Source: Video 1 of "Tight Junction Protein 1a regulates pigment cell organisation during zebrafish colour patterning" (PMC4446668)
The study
The authors study zebrafish carrying mutations in the gene for Tight Junction Protein 1a (Tjp1a, ZO-1a), mainly to ask what this protein does in pigment cells of the skin. Zebrafish also have a related gene, tjp1b, and the authors ask whether the two can stand in for each other by injecting a morpholino against tjp1b into embryos with and without working Tjp1a.

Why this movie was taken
It is the untreated wild-type reference for that experiment; companion movies show injected wild-type and injected mutant embryos. One living wild-type embryo, not injected, is filmed at about 50 hours post fertilisation. Single panel, greyscale transmitted light, no fluorescent marker; dark areas are not a reporter signal. The file has 20 frames. No clock or scale bar is visible in the first and last frames, and the frame interval and scale are not stated.

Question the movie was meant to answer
What is the state of blood flow in an untreated wild-type embryo at this age, as judged from any movement visible inside it?

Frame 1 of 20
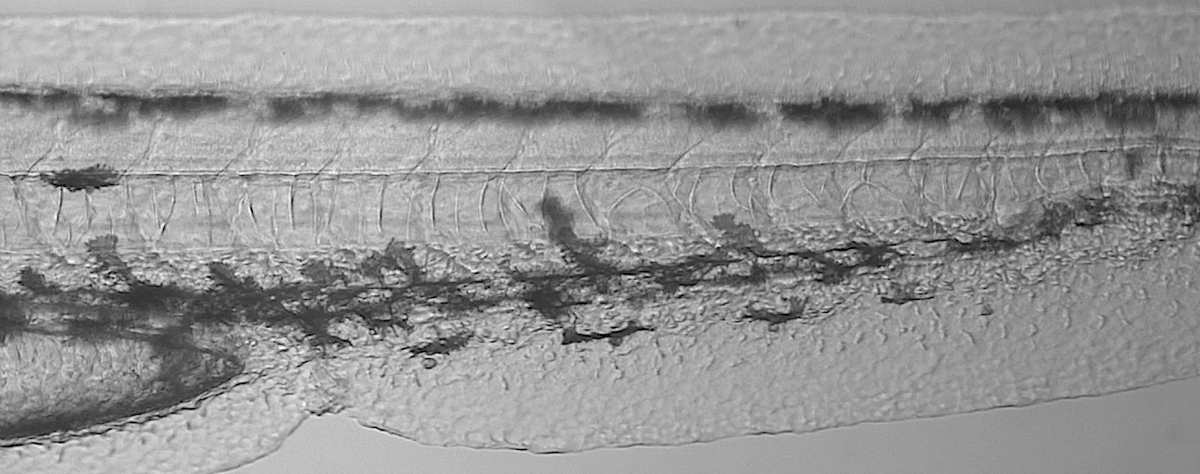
The tail of this wild-type embryo is organised around the notochord, whose large vacuolated cells meet at thin curved walls and form a stiff, pressurised rod. The spinal cord lies above it, muscle segments flank both, and thin fin fold edges the body. The yolk extension ends near the vent, placing the head toward that side.

Just beneath the notochord, in the granular, cell-rich strip, run the two axial vessels. In zebrafish of this age, the heart pumps blood tailward through the dorsal aorta and it returns through the caudal vein below, with segmental vessels looping up between the muscle blocks. Oblique double lines over the spinal cord follow that segmental pattern and may be such vessels or muscle boundaries. Around the vein, blood stem cells normally settle in the caudal haematopoietic tissue, so not every rounded cell here need be circulating.

Melanophores, dark with melanin, form dorsal and ventral stripes and partly hide the vessels.

The experiment asks whether Tjp1b can cover for Tjp1a, both scaffold proteins linking membrane junctions to actin; this uninjected fish sets the baseline. Its anatomy looks intact, with no obvious swelling or pooled blood, but one still cannot establish flow: that requires cells changing position between frames while the surrounding tissue stays put.

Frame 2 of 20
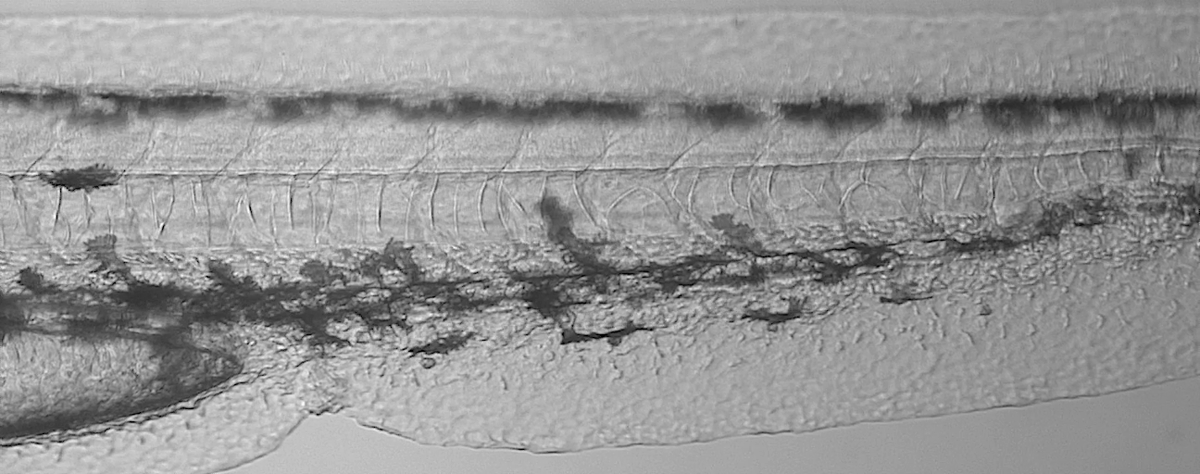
Blood cells are moving through the axial vessels, and in opposite directions. Just beneath the notochord, in the dorsal aorta past the vent, the pattern of cells has shifted tailward. In the broad strip along the ventral edge of the tail, just above the fin fold and the lowest melanophores, it has shifted headward. That strip is therefore the caudal vein. The notochord cell walls, the melanophores and the end of the yolk extension keep their places relative to one another, so neither a muscle twitch nor drift of the whole embryo explains this.

The arrangement is what heart-driven circulation predicts: erythrocytes travel out along the aorta and return by the vein, while resident haematopoietic and stromal cells stay anchored. The aortic cells look low in contrast and somewhat drawn out along the vessel, as cells travelling fast during an exposure would.

The aortic match is looser than the venous one, and above the yolk extension the arterial cells cannot be matched at all. One pair of frames also cannot show whether the flow pulses, or rule out cells rocking back and forth.

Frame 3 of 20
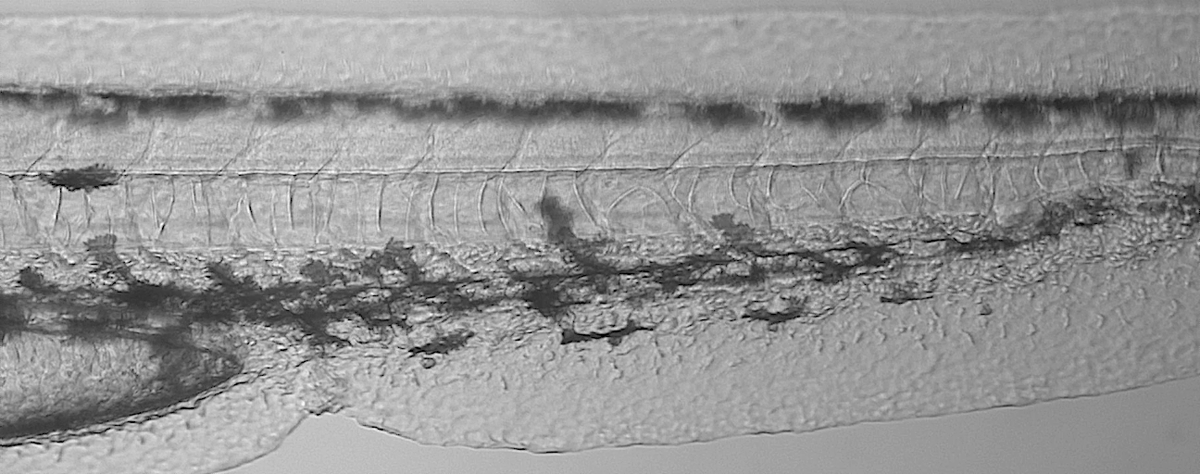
The heart is now pushing blood quickly along the aorta, and the segmental vessels are perfused too. Under the notochord past the vent, the erythrocyte pattern has moved tailward again by roughly a quarter of the notochord's height, too far for most cells to be matched one by one. The profiles look stretched along the body axis, as fast cells would. Venous cells along the ventral edge of the tail have moved headward again, a little faster than in the previous step. A second step in the same directions makes rocking unlikely.

Over the spinal cord past the vent, a small oval profile inside one oblique double line now sits nearer the notochord. If it is the same erythrocyte, it moved ventrally, as in a segmental vein draining the dorsal side. In the next line tailward, the profile near the dorsal end has gone, so a cell has probably left there. These lines carry blood cells and are therefore vessels, not only muscle boundaries.

Notochord walls and pigment cells hold still throughout.

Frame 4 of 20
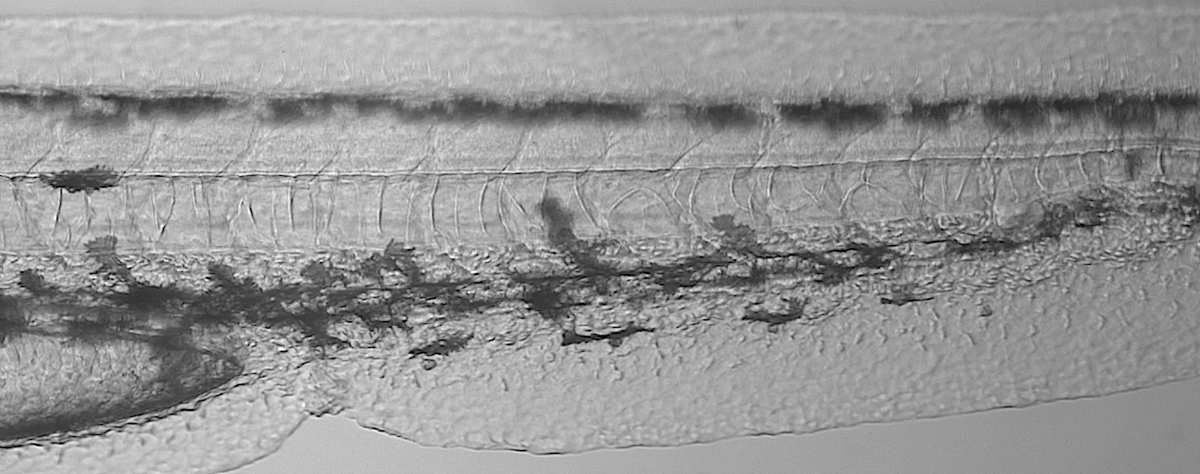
Blood in the dorsal aorta is slowing while it still runs tailward. The erythrocyte pattern under the notochord advances only about half as far as in the previous step. The cells above the yolk extension look shorter, more crowded and more sharply edged, as slower cells would during one exposure. Turning discs may add to the change, but forward travel is now seen directly.

Venous blood along the ventral edge of the tail keeps moving headward, at least as fast as in the previous step. It has not slowed with the artery, as expected if a pressure pulse reaches the vein later and weakened by the vessels between.

In the anterior segmental line just tailward of the isolated melanophore, a small profile has reached the notochord's upper edge from slightly below, so this line is a vessel and its cell probably moved dorsally. Past the vent, the oval that moved ventrally in the last step has probably moved a further step toward the notochord.

Pigment over the posterior cardinal vein above the yolk extension still hides most of the flow there.

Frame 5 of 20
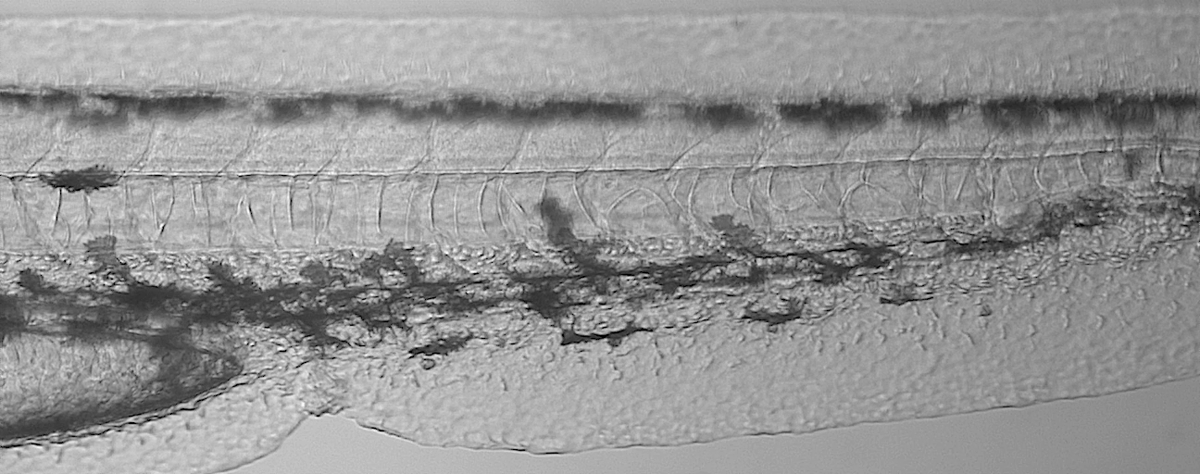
Blood in the dorsal aorta slows further, and the same erythrocytes can now be followed rather than being replaced. The pattern under the notochord moves tailward by less than a tenth of the notochord's height and stays largely recognisable. The profiles look short, rounded and sharply outlined, both above the yolk extension and farther toward the tail. Plump, crisp outlines now coincide with a small measured advance, so they do mark slow flow, probably between two heartbeats, although disc orientation also affects their shape.

The caudal vein continues headward with little loss of speed, so venous return is steadier than arterial flow.

A cluster of rounded profiles under one ventral melanophore, just below the aortic strip, keeps its place and arrangement. These are probably resident cells or fixed tissue, and they show that the movement is confined to the vessels rather than being a focus shift.

Above the yolk extension, pigment leaves flow in the posterior cardinal vein uncertain.

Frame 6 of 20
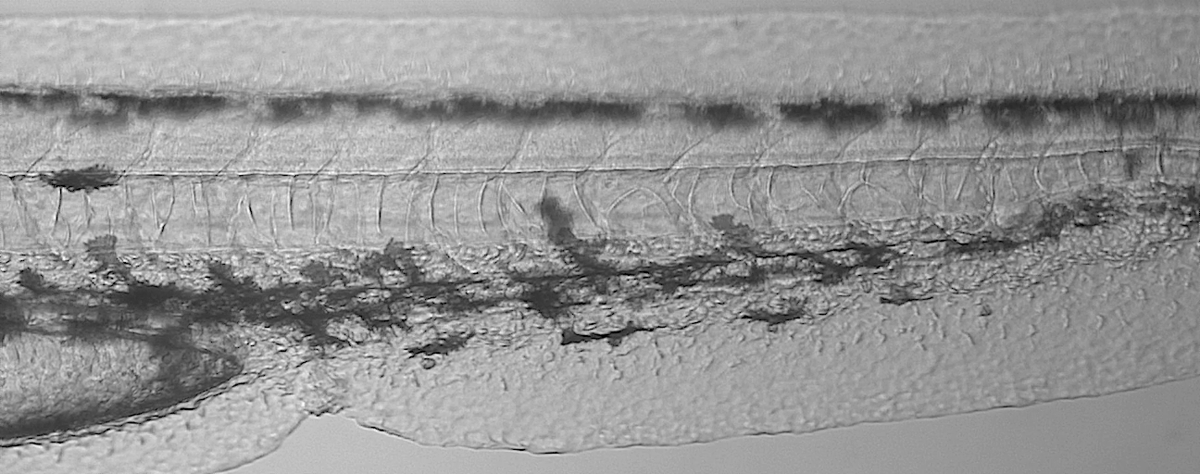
An erythrocyte is climbing a segmental artery in the anterior part of the field. In the oblique line just tailward of the isolated melanophore on the notochord, an oval that lay near the notochord's upper edge now sits farther up, beside the spinal cord. It continues the path of the cell that reached that edge at frame 4, so dorsal travel is well supported. In the next line tailward a cell moves the opposite way, from just under the dorsal melanophore stripe toward the notochord, as in a segmental vein. Neighbouring vessels therefore carry blood up from the aorta and back down.

The dorsal aorta is close to its slowest. Its cells creep tailward by about a twentieth of the notochord's height and most keep their arrangement, so the slight flattening of some profiles is probably discs turning rather than new cells arriving. Venous blood along the ventral edge of the tail still runs headward.

The cluster under the ventral melanophore keeps its arrangement, consistent with resident cells.

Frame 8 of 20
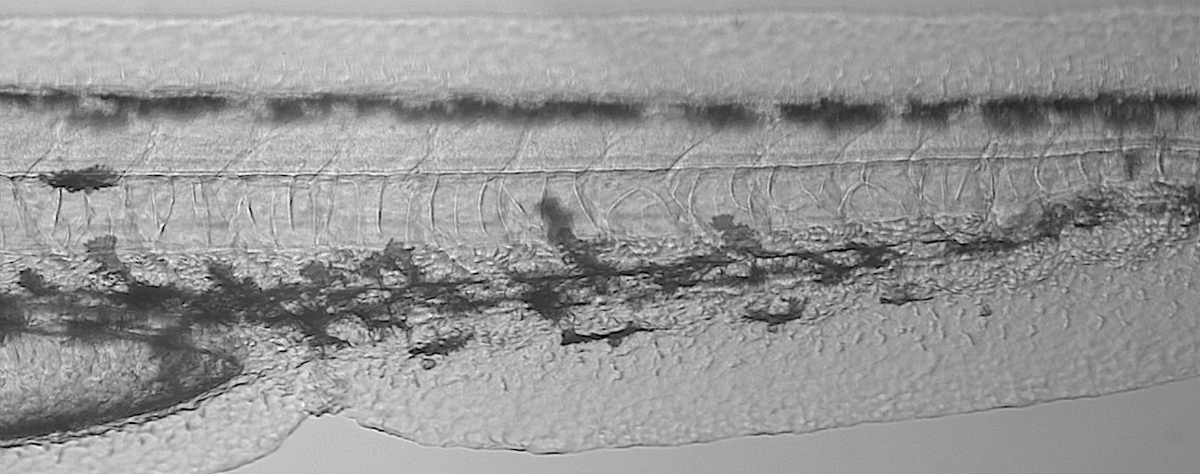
Blood in the dorsal aorta reaches its slowest point and then begins to speed up, all the time running tailward. In the first step erythrocytes advance by only about a twentieth of the notochord's height and stay compact. In the second they advance roughly twice as far, and their profiles become thinner and more streaked by frame 8. Speed and outline change together, which ties the elongated shapes to faster flow and supports a heartbeat-driven pulse. The interval is not stated, so no heart rate follows.

Caudal vein cells keep moving headward, slightly slower than a few frames earlier. Arterial speed has varied severalfold so far, whereas venous speed has varied by less than a factor of two.

In the anterior segmental line, two cells travelling one behind the other climb from beside the spinal cord toward the dorsal stripe, confirming this vessel as a segmental artery. In the next line tailward, a single cell keeps descending toward the notochord, as in a segmental vein.

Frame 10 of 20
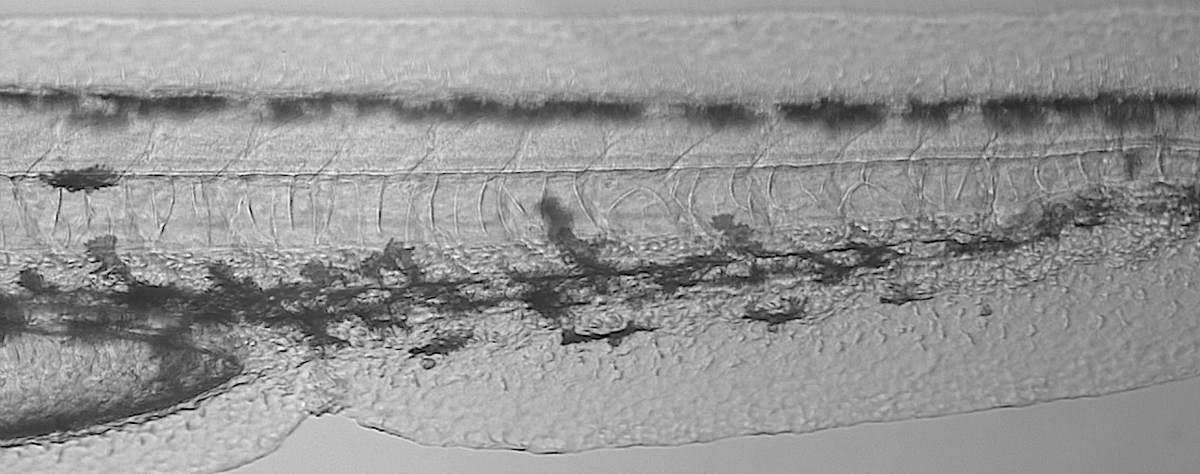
A new surge drives blood along the dorsal aorta. The tailward advance of the erythrocytes rises from well under a tenth of the notochord's height per step to about a quarter or more, most clearly past the vent. Many cells can no longer be matched. Their profiles at frame 9 are the most drawn out along the vessel so far, and somewhat shorter by frame 10. This resembles the fast phase near frames 2 and 3, so flow is probably pulsing with the heartbeat, each surge following a slow phase.

The caudal vein continues headward and begins to quicken. Through a gap in the pigment over the posterior cardinal vein, nearer the head, cells also probably move headward, so blood leaving the tail seems to pass on toward the heart.

In the anterior segmental artery, the two climbing cells reach the dorsal stripe and new cells follow from the notochord's upper edge. Past the vent, another segmental vessel carries a cell dorsally in a long stride during the surge.

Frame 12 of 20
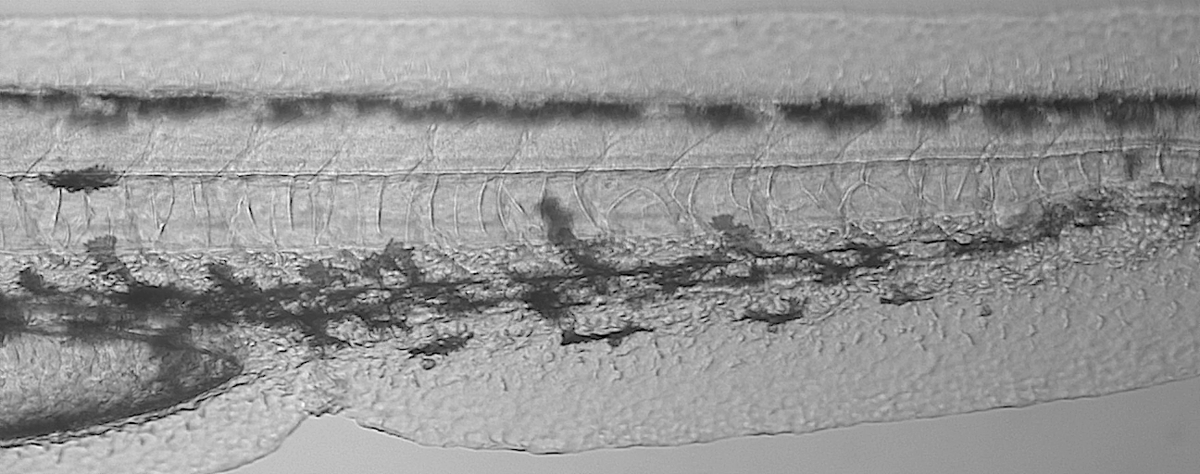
Neighbouring segmental vessels past the vent carry blood in opposite directions. In the more headward of the pair, cells enter from beneath the dorsal melanophore stripe and move down toward the notochord, as in a segmental vein. In the next one tailward, two cells climb from near the notochord's upper edge, as in a segmental artery. Both vessels end the interval with a small rounded profile near their dorsal ends, one having come down and the other up. In zebrafish, segmental arteries and veins are linked by a longitudinal vessel along the dorsal side (PMC10721208), so this pair may belong to one such circuit, although the link itself is hidden by pigment here.

The surge in the dorsal aorta is dying away. Tailward movement drops to less than half between the two steps, and erythrocyte profiles become shorter and crisper. Caudal vein cells move headward at about their fastest, just after the aortic peak, so the pulse probably reaches the vein late and damped.

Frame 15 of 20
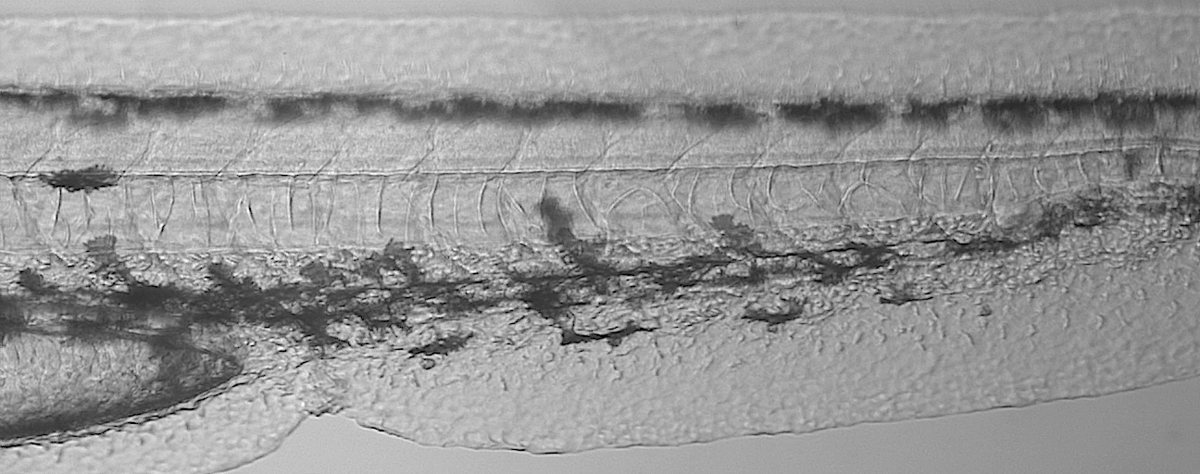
Blood cells keep moving through the two segmental vessels past the vent. In the more headward one, the rounded profile seen near the dorsal end at frame 12 steps down toward the notochord, still visible in each frame. In the next one tailward, the uppermost cell leaves toward the dorsal stripe and a following cell climbs into its place. The vessels stay open and the cells are not lodged. The anterior segmental artery also carries a cell dorsally, while its neighbour carries one ventrally, so supply and return run side by side along the tail.

The dorsal aorta is in another slow phase. Its erythrocytes advance tailward by only about a twentieth of the notochord's height at each step, keep much of their arrangement and stay compact with sharp edges throughout. Flow is slow but does not stop or reverse, so the tissue is still supplied between surges.

The caudal vein continues headward and slows slightly. The rounded cells under the ventral melanophore keep roughly the same arrangement, as resident cells would.

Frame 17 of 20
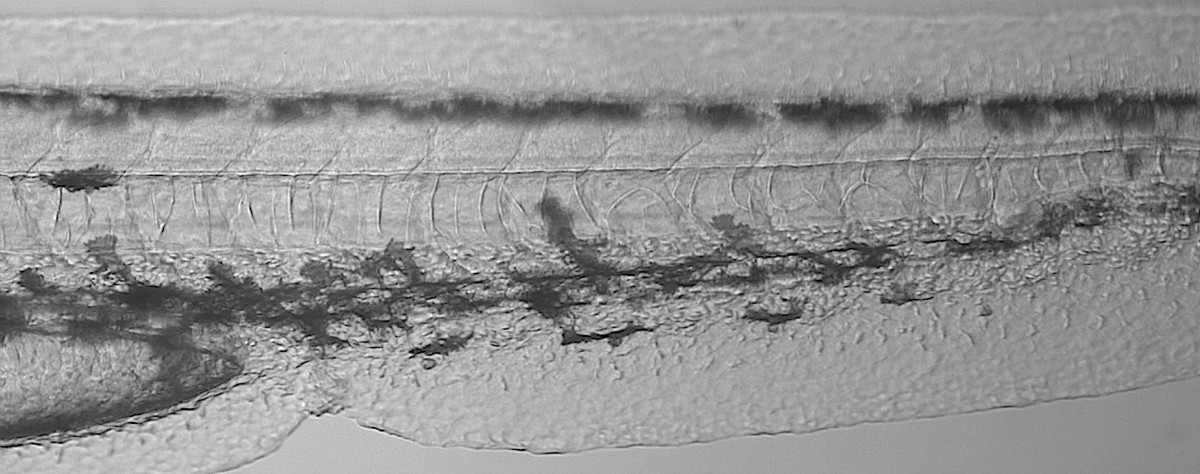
A further surge drives blood along the dorsal aorta. The crowded, sharp-edged erythrocytes of frame 15 give way at frame 16 to faint profiles drawn out along the vessel, more strongly than at any earlier frame. At frame 17 they are still elongated, though less so. Past the vent, the pattern advances tailward by about a fifth and then a third of the notochord's height. Notochord walls keep their sharpness, so the streaking is cell movement and not loss of focus. This is the third fast phase, following those near frames 2 to 3 and 9 to 10 by regular gaps of about seven frames, as a steady heartbeat would give.

Above the yolk extension the cells move too far to be matched, so peak speed there is not measured. Caudal vein cells continue headward and quicken only slightly.

Segmental arteries respond too: cells in the anterior artery and in the one past the vent climb in longer strides than in the slow phase, while a cell in the anterior segmental vein creeps ventrally at the notochord's upper edge.

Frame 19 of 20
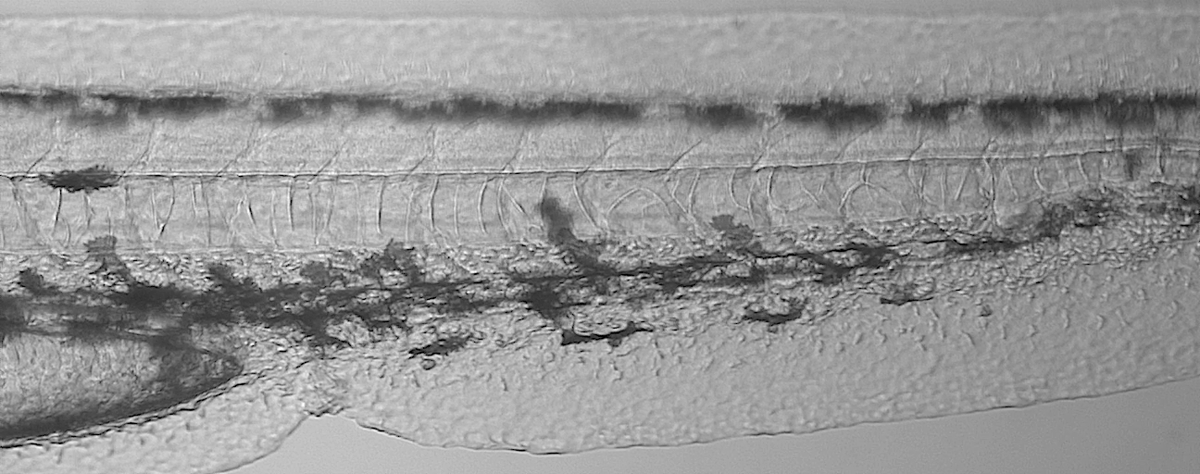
The latest surge in the dorsal aorta subsides. Erythrocytes still move tailward, but the second step is only about half as long as the first, and past the vent their profiles finish plumper, more crowded and more sharply edged. In the pocket just above a ventral melanophore, caudal vein cells keep running headward at a nearly even rate while their outlines vary, so venous shape changes here probably reflect turning discs more than a change in speed.

A ringed, rounded profile beside the branched melanophore's arm stays put amid this traffic, as a resident or wall-attached cell would.

In the segmental artery past the vent, a small profile climbs from below the notochord's upper edge to just above it, following other cells that are already nearer the dorsal stripe. In the vein immediately headward of it, cells move down instead.

Directed movement against fixed tissue, with no reversal and no pooling, shows active circulation in this wild-type embryo. A surge about every seven frames fits a regular heartbeat, but without the frame interval neither heart rate nor absolute speed can be given.

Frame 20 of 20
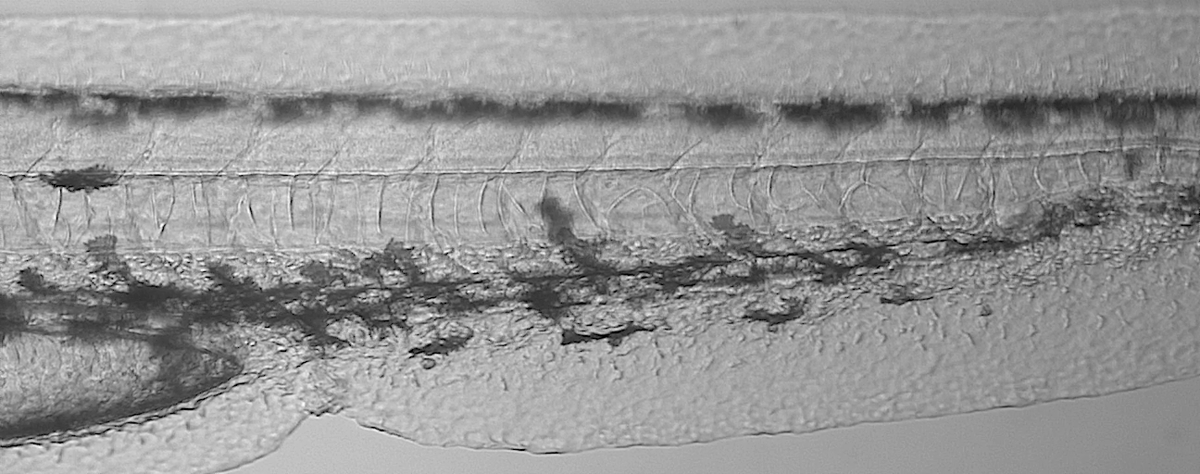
Blood continues through the segmental vessels while the dorsal aorta is again in its slow phase. In the anterior segmental line just tailward of the isolated melanophore, ringed oval profiles lie slightly farther dorsally than in the last frame, continuing the climb seen in this artery before. In the next line tailward a cell takes another step down toward the notochord. Past the vent, the cell that had just crossed the notochord's upper edge climbs on.

The aortic erythrocytes above the yolk extension are mostly the same ones as in frame 19, shifted tailward by about a twentieth of the notochord's height, and their compact outlines fit slow flow between heartbeats. Caudal vein cells still move headward. In the posterior cardinal vein, pigment leaves this last step unresolved.

Overall, this wild-type embryo has active circulation: tailward in the aorta, headward in the caudal vein, and up or down through segmental arteries and veins. This is the baseline for judging the injected embryos. The movie gives no heart rate or absolute speed without a frame interval and scale, and says nothing by itself about Tjp1a or Tjp1b.

